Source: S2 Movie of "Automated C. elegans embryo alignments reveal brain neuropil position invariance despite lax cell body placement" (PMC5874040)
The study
The authors film developing C. elegans embryos on a light-sheet microscope and write software to align them in space and time, so that cell positions and early assembly of the nerve ring (the brain neuropil) can be compared between animals.

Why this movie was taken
It shows the one wild-type embryo (strain OS10584, 20°C) chosen as the reference for all alignments. Turning of the whole embryo about its long axis has been cancelled by computer, so every time point is shown in the coordinate system of the first. Red: his-72p::HIS-24::mCherry, nuclei of most cells. Green: two GFP reporters in one channel, unc-130 (nuclei of some anterior cells and a few posterior ones) and ceh-17 (cell bodies and processes of sublateral neurons, the ALA neuron and a few others). Single panel, long axis horizontal; by the paper's convention anterior is right. 70 frames, 2 min apart, printed clock 320 to 458 min (T20 to T89). Scale bar 10 µm. How the stacks are projected is not stated.

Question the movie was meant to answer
Once whole-embryo rotation is removed, what changes in the position, shape and brightness of the labelled cells and their processes remain visible?

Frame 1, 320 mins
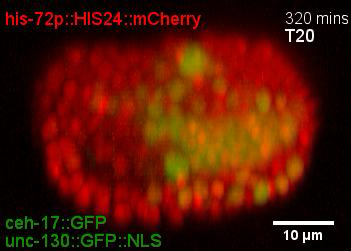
The embryo is a closed, shell-bound system: nearly all its cells already exist, and its shape must now come mostly from cells moving, changing shape and differentiating. In C. elegans at about this age, epidermal sheets normally spread to enclose the ventral side, then actomyosin contraction in the epidermis squeezes the ovoid into a worm. Inside, head neurons gather and send processes into the nerve ring, while others extend axons along the body. Muscle twitching later rolls the animal in its shell; here rotation about the long axis is subtracted, so the remaining displacement should mostly reflect morphogenesis.

At 320 min the embryo has not begun to elongate: HIS-24::mCherry nuclei pack an ovoid about 46 µm long, with at most a slight ventral flattening and no tail fold. The posterior interior holds fewer, dimmer nuclei, probably the gut primordium, though weak expression or depth could contribute. The GFP reporters are already regionalised, nearly absent posteriorly. The largest positive structure is a continuous rod of cells, roughly 22 µm long and 8 µm across, running inside the head from mid-body almost to the front; its shape and place suggest the pharynx primordium. Separate nucleus-sized spots around the head overlap histone, as expected for nuclear unc-130. Two larger, brighter cells lie on opposite sides at mid-body; the shared channel cannot say which reporter marks them. No axon-like process is visible, so outgrowth has not started or is below detection.

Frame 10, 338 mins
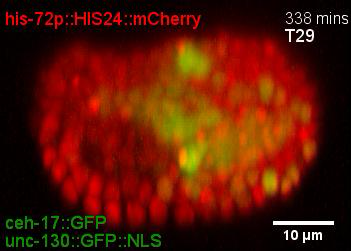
The embryo is leaving the ovoid stage: the body surface has begun to pinch in on one side, just posterior to one of the two bright mid-body GFP clusters. The hollow deepens gradually and is clear by about 336 min, as expected at the bean stage. If so, this is the ventral side, and the opposite row of large, spaced nuclei is probably dorsal epidermis. Epidermal closure and early actomyosin contraction could drive it, but neither is labelled.

GFP-positive nuclei along the dorsal head move about 1.5 µm anteriorly and as far ventrally, and those near the nose shift ventrally, while the ventral bright cluster stays almost in place. This fits the head curling ventrally, though some uncorrected in-plane turning could contribute.

The bright cell deeper in mid-body advances about 2 µm and brightens, suggesting reporter accumulation. From about 328–332 min its signal is no longer round but reaches about 5 µm anteriorly and ventrally as a blunt wedge, so either the cell is polarising or a positive neighbour is emerging beside it. Its ventral counterpart broadens into two lobes, probably neighbouring cells. No thin process is resolved.

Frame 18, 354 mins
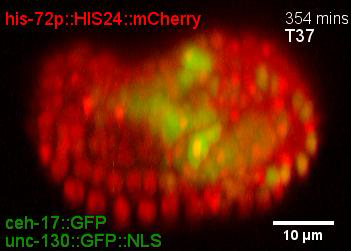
The embryo is passing from bean toward comma shape. The ventral hollow deepens steadily, from a little over 2 to nearly 4 µm, separating head from tail, while overall length barely changes, so bending dominates over elongation so far. Opposite the hollow, probable dorsal epidermal nuclei advance about 2 µm anteriorly, and a second, regular row resolves beneath them. Contraction of the lateral epidermis probably drives the bend, as it drives early elongation in other work (PMC6027879), though actomyosin and junctions are unlabelled.

GFP-positive nuclei at the nose keep shifting ventrally by about 1 µm, and those on the ventral head move 1–2 µm the same way. The long GFP-positive rod inside the head, the probable pharynx, tilts so that its front end lies more ventrally, while the bright ventral cluster hardly moves. An internal organ turning with the surface favours head curling over simple in-plane rotation.

The bright cell in deep mid-body moves about 3 µm, mostly ventrally, and its elongated signal lengthens from about 5 to 8 µm. GFP now surrounds a histone-bright nucleus, suggesting cell-filling ceh-17 reporter, although superimposed cells could look alike. Its anterior extension may be polarisation or a neighbour; it is too short and blunt to call an axon. The cells just behind it also brighten.

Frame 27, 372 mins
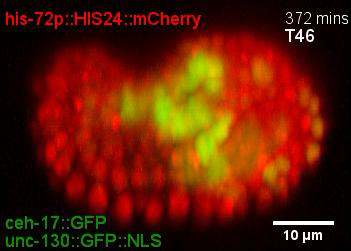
The embryo bends further into the comma while the GFP reporters build up in probable neurons. The ventral hollow deepens by about 1 µm and its head-side wall steepens, yet overall length barely changes. Probable dorsal epidermal nuclei spread gradually along the outer curve: five that can be followed span about 9% more distance. The dorsal side is probably being stretched as contraction elsewhere bends the body. Nuclei at the nose travel another 2 µm or more ventrally, continuing the head curl. The rod-shaped probable pharynx loses its visible front part, its front end receding about 3 µm; that end may be tilting out of view as the head turns, or switching its reporter off.

GFP rises steadily in a band of cells from the ventral cluster to the deep mid-body, and a separate positive cell resolves beneath the hollow. This probably reflects ceh-17 accumulation as neurons differentiate, though clearing crowded cells from the light path could contribute.

The histone-bright nucleus slides posteriorly and dorsally off the deep GFP cell, so my earlier reading that GFP surrounded its own nucleus is weakened: it was probably a superimposed neighbour. The anterior extension persists, but is still thick enough to be another cell body; no axon is resolved.

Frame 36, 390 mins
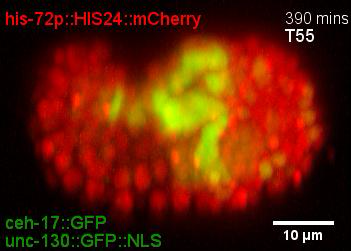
The embryo remains at the comma stage, with its ventral hollow deepening another 1 µm or so and no gain in overall length. Nuclei at the nose move 2–3 µm ventrally at a steady pace, so the head is still curling. GFP in the leading one of these nuclei falls by about a quarter while histone signal at the same place holds, which favours reporter loss over a change in depth; other head nuclei keep their GFP. The probable pharynx now shows only as a compact rounded mass just anterior to the bright neurons. The probable dorsal epidermal nuclei now largely keep their spacing, so the earlier dorsal stretch has slowed.

The GFP-positive cell beneath the hollow slides about 2 µm posteriorly and thins into an oblique spindle, while a dimmer positive cell becomes clear in the widening gap behind the head cluster. A histone-bright neighbour moves with the spindle, suggesting that tissue is being drawn tailward, not one cell crawling.

By about 384 min, the deep GFP cell and its anterior extension form a continuous dorsoventral strip joining the ventral cluster. Growing neuronal processes could contribute, but at over 2 µm wide it may simply be cell bodies packing together; nerve-ring assembly is not demonstrated.

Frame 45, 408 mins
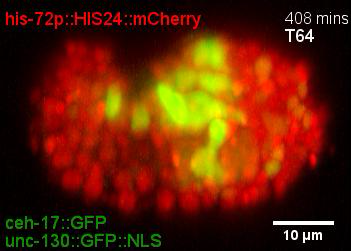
The embryo deepens its comma while its GFP-positive cells take on individual shapes. The ventral hollow grows by almost 2 µm, to more than 7 µm, its largest gain so far, as a cleft opens between tail and head; body length does not change, so this is still bending. Nuclei at the nose shift a further 1–2.5 µm ventrally, continuing the head curl.

The dorsoventral strip resolves into a compact, bright round cell (from about 396 min) joined by a narrowing neck to a broader, dimmer group on its dorsal side. This supports my earlier alternative that the strip was largely packed cell bodies. The neck, roughly 2 µm wide, could be a thick early process or two cells touching.

The posterior end of the ventral cluster sharpens into an oblique spindle about 7 µm long, and unlabelled seams open between its neighbours; probably cells are polarising and rearranging as reporter accumulates. A short, tapered GFP extension appears at its anterior edge by about 400 min, but it overlaps histone signal, so it may be a small cell.

Beneath the hollow, the spindle-shaped cell stops sliding tailward and broadens, and the dimmer cell ahead of it brightens.

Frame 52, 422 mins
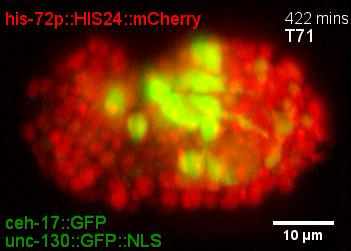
A neuron, or a small bundle of them, is now extending an axon-like process through the head. The short extension noted earlier lengthens from the ventral cluster's anterior edge into a thin, nearly straight GFP line, reaching anteriorly and dorsally past histone-marked nuclei. It grows from about 4 to 9 µm, fastest before 416 min. This supports outgrowth over my small-cell alternative; the line probably carries cell-filling ceh-17 reporter, but its owner and any part in the nerve ring remain unresolved.

The neck to the dorsal GFP group thins by about 412 min, leaving at most a faint thread, and the group splits into separate cells. The neck was therefore probably cells in contact, although a stretched process is possible.

The ventral hollow passes its greatest depth near 410 min and then closes, losing about 2.5 µm by 422 min as the tail bulge approaches the head. Bending has thus given way to further folding, though residual rotation could contribute. Beneath the hollow, the anterior GFP cell brightens and moves about 1 µm dorsally; the other's histone-bright neighbour now overlaps it, so they are not simply carried together.

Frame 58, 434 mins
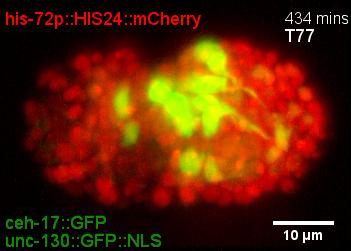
Neurite outgrowth is spreading among the ventral head neurons. From about 428 min, one or more thin GFP processes become clear ventral to the first, curving anteriorly and dorsally for roughly 7 µm. The first process brightens and its cell body tapers into a thick base, but its tip barely advances. It has stopped about 2 µm short of a GFP-positive cell on the dorsal side of the front head, which itself brightens steadily, so the process may be nearing a target. The two courses converge on this cell, which suggests shared guidance, probably among ceh-17 neurons, but no nerve ring is resolved.

A ventral cell keeps a fine thread toward the dorsal GFP group, bridging the gap at about 430–432 min and then fading. It may be a neurite, or what is left of the contact those cells had when they formed one strip.

Beneath the hollow, the two GFP cells narrow and more than halve their separation along the body axis, from about 4 to under 2 µm; the anterior one moves about 1 µm dorsally and dims. The tail bulge advances 1–2 µm toward the head as posterior nuclei rearrange. Tail folding probably contributes, but twisting of the posterior body relative to the head could survive whole-embryo rotation correction.

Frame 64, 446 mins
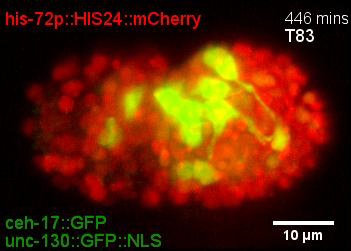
Head neurites are linking up while the body begins folding on itself. The ventral process lengthens and straightens, and by about 440 min both it and the earlier process reach the brightening GFP-positive cell on the dorsal side of the front head, outlining a loop in this view; projection could create the apparent contact. The path from ventral neurons to one dorsal cell is what an early nerve ring would give: ceh-17 is expressed in SIA and ALA (PMC9189131), ALA lies dorsally and sends its neurites ventrally into the ring (PMC4764590), and in other embryos some axons enter the ring at about 400–440 min (PMC5253673, PMC8843091). Ring identity is still a guess, since no other marker shows the neuropil, and dendrites are not excluded.

From about 440 min, the ventral-cluster cell again shows a thin thread, reaching about 4–5 µm dorsally and ending just short of the dorsal GFP group. It could be a neurite, or the earlier bridge drawn out as the cells separate.

Beneath the hollow, the two GFP cells pass each other at about 438 min: the ventral one moves nearly 2 µm headward, the dorsal one over 3 µm tailward, becoming irregular. The tail bulge advances headward as dorsal surface nuclei slide tailward, with overall length unchanged. Probably the elongating body is folding inside the shell, though residual twisting could contribute.

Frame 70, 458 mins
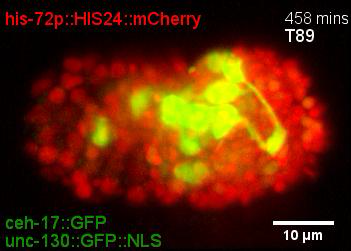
Tail folding now dominates the embryo's shape, while the head neurites consolidate. Along the ventral side, tail-bulge nuclei advance until they nearly fill the hollow behind the head; dorsal surface nuclei slide about 2 µm tailward and overall length holds. The two GFP cells beneath the hollow follow this opposing flow, roughly doubling their axial separation; the dorsal one also compacts and brightens. Their motion is smooth from one time point to the next, without jumps, so muscle twitching is unlikely to be what moves them. Elongation driven by epidermal contraction probably bends the body around inside the shell, though residual twisting is not excluded.

The two head processes brighten by about a third along nearly unchanged routes, and the dorsal cell they meet brightens and lengthens along them. GFP filling or added neurites are likelier than further extension; real contact remains unproven.

The thread toward the dorsal GFP group shortens to a stub by about 450 min and is almost gone by 458 min as its cell rounds up. A lasting nerve-ring neurite is therefore unlikely: a transient protrusion, a drawn-out contact that broke, or a process lost in depth fits better. A neighbouring GFP cell shifts dorsally from the cluster, so cell bodies are still sorting.

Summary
The embryo builds its body and wires its head at the same time, inside a shell. It begins as an ovoid (320 min), and a ventral hollow then separates head from tail, clear by 338 and more than 7 µm deep near 410 min. The head curls ventrally until about 408 min, turning the rod-shaped probable pharynx with it. From about 412 min the tail bulge advances headward, nearly filling the hollow by 458 min. Epidermal contraction probably drives this shaping, but it is unlabelled. My notes called length unchanged between steps. Across the whole movie the outline lengthens by about 3 µm and narrows by about 5 µm, although residual turning could contribute.

Meanwhile GFP accumulates in probable ceh-17 neurons. Blurred groups resolve into separate cells by about 408 min. The first process extends from about 4 µm at 408 to 9 µm by 422 min, and a more ventral one is clear from 428 min. By about 440 min both appear to reach a GFP-positive cell on the dorsal side of the front head. They then brighten along nearly fixed routes to 458 min, while cell bodies keep sorting behind them.

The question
The movie answers it partly. The visible changes are clear. In position, the head curls, the tail folds, and two GFP cells beneath the hollow pass each other (compare 434 and 458). In shape, ovoid becomes comma and then fold (320, 408, 458), the GFP rod in the head shrinks to a rounded mass (320, 390), and rounded GFP cells acquire tapers and processes (408, 434, 458). In brightness, probable neurons gain GFP (320 to 408), and both processes brighten (434 to 458). Their causes are less certain. The paper's uncorrected movie of this embryo differs strongly early on and becomes nearly identical by about 440 min, so a large roll was removed before then and little afterwards. One projection hides depth, and twisting of the tail against the head could survive correction. One embryo cannot show recurrence, but the paper's overlay with one test embryo shows a similar loop closing on a similar cell at about the same time.

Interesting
1. Two processes and one cell outline a loop (434, 458). It could be an early part of the nerve ring, with neurites from ventral ceh-17 neurons converging on a dorsal cell, perhaps ALA, which normally sends its own neurites ventrally into the ring (PMC4764590). The loop is clear in projection and recurs in the test embryo, but its identity is a guess. Three-dimensional lineage tracing, single-cell labels and a ring marker would test it.

2. The two GFP cells beneath the hollow reverse order along the body axis at about 438 min. They may lie on opposite sides of a twisting or folding posterior body. Their smooth tracks argue against muscle twitching, though 2-min sampling could miss brief jerks. The swap is certain; the cause is not. Tracking them in depth and repeating in muscle-paralysed mutants would separate these.

3. The leading nuclei at the nose lose GFP while the neurons gain it (354 to 408), the clearest by more than a third. Histone signal at the same places does not fall, so depth alone is unlikely, but overlapping nuclei could hide it. Other head nuclei hold their GFP, so unc-130 is probably not switching off everywhere as ceh-17 rises. Separately coloured reporters followed in each nucleus would tell.

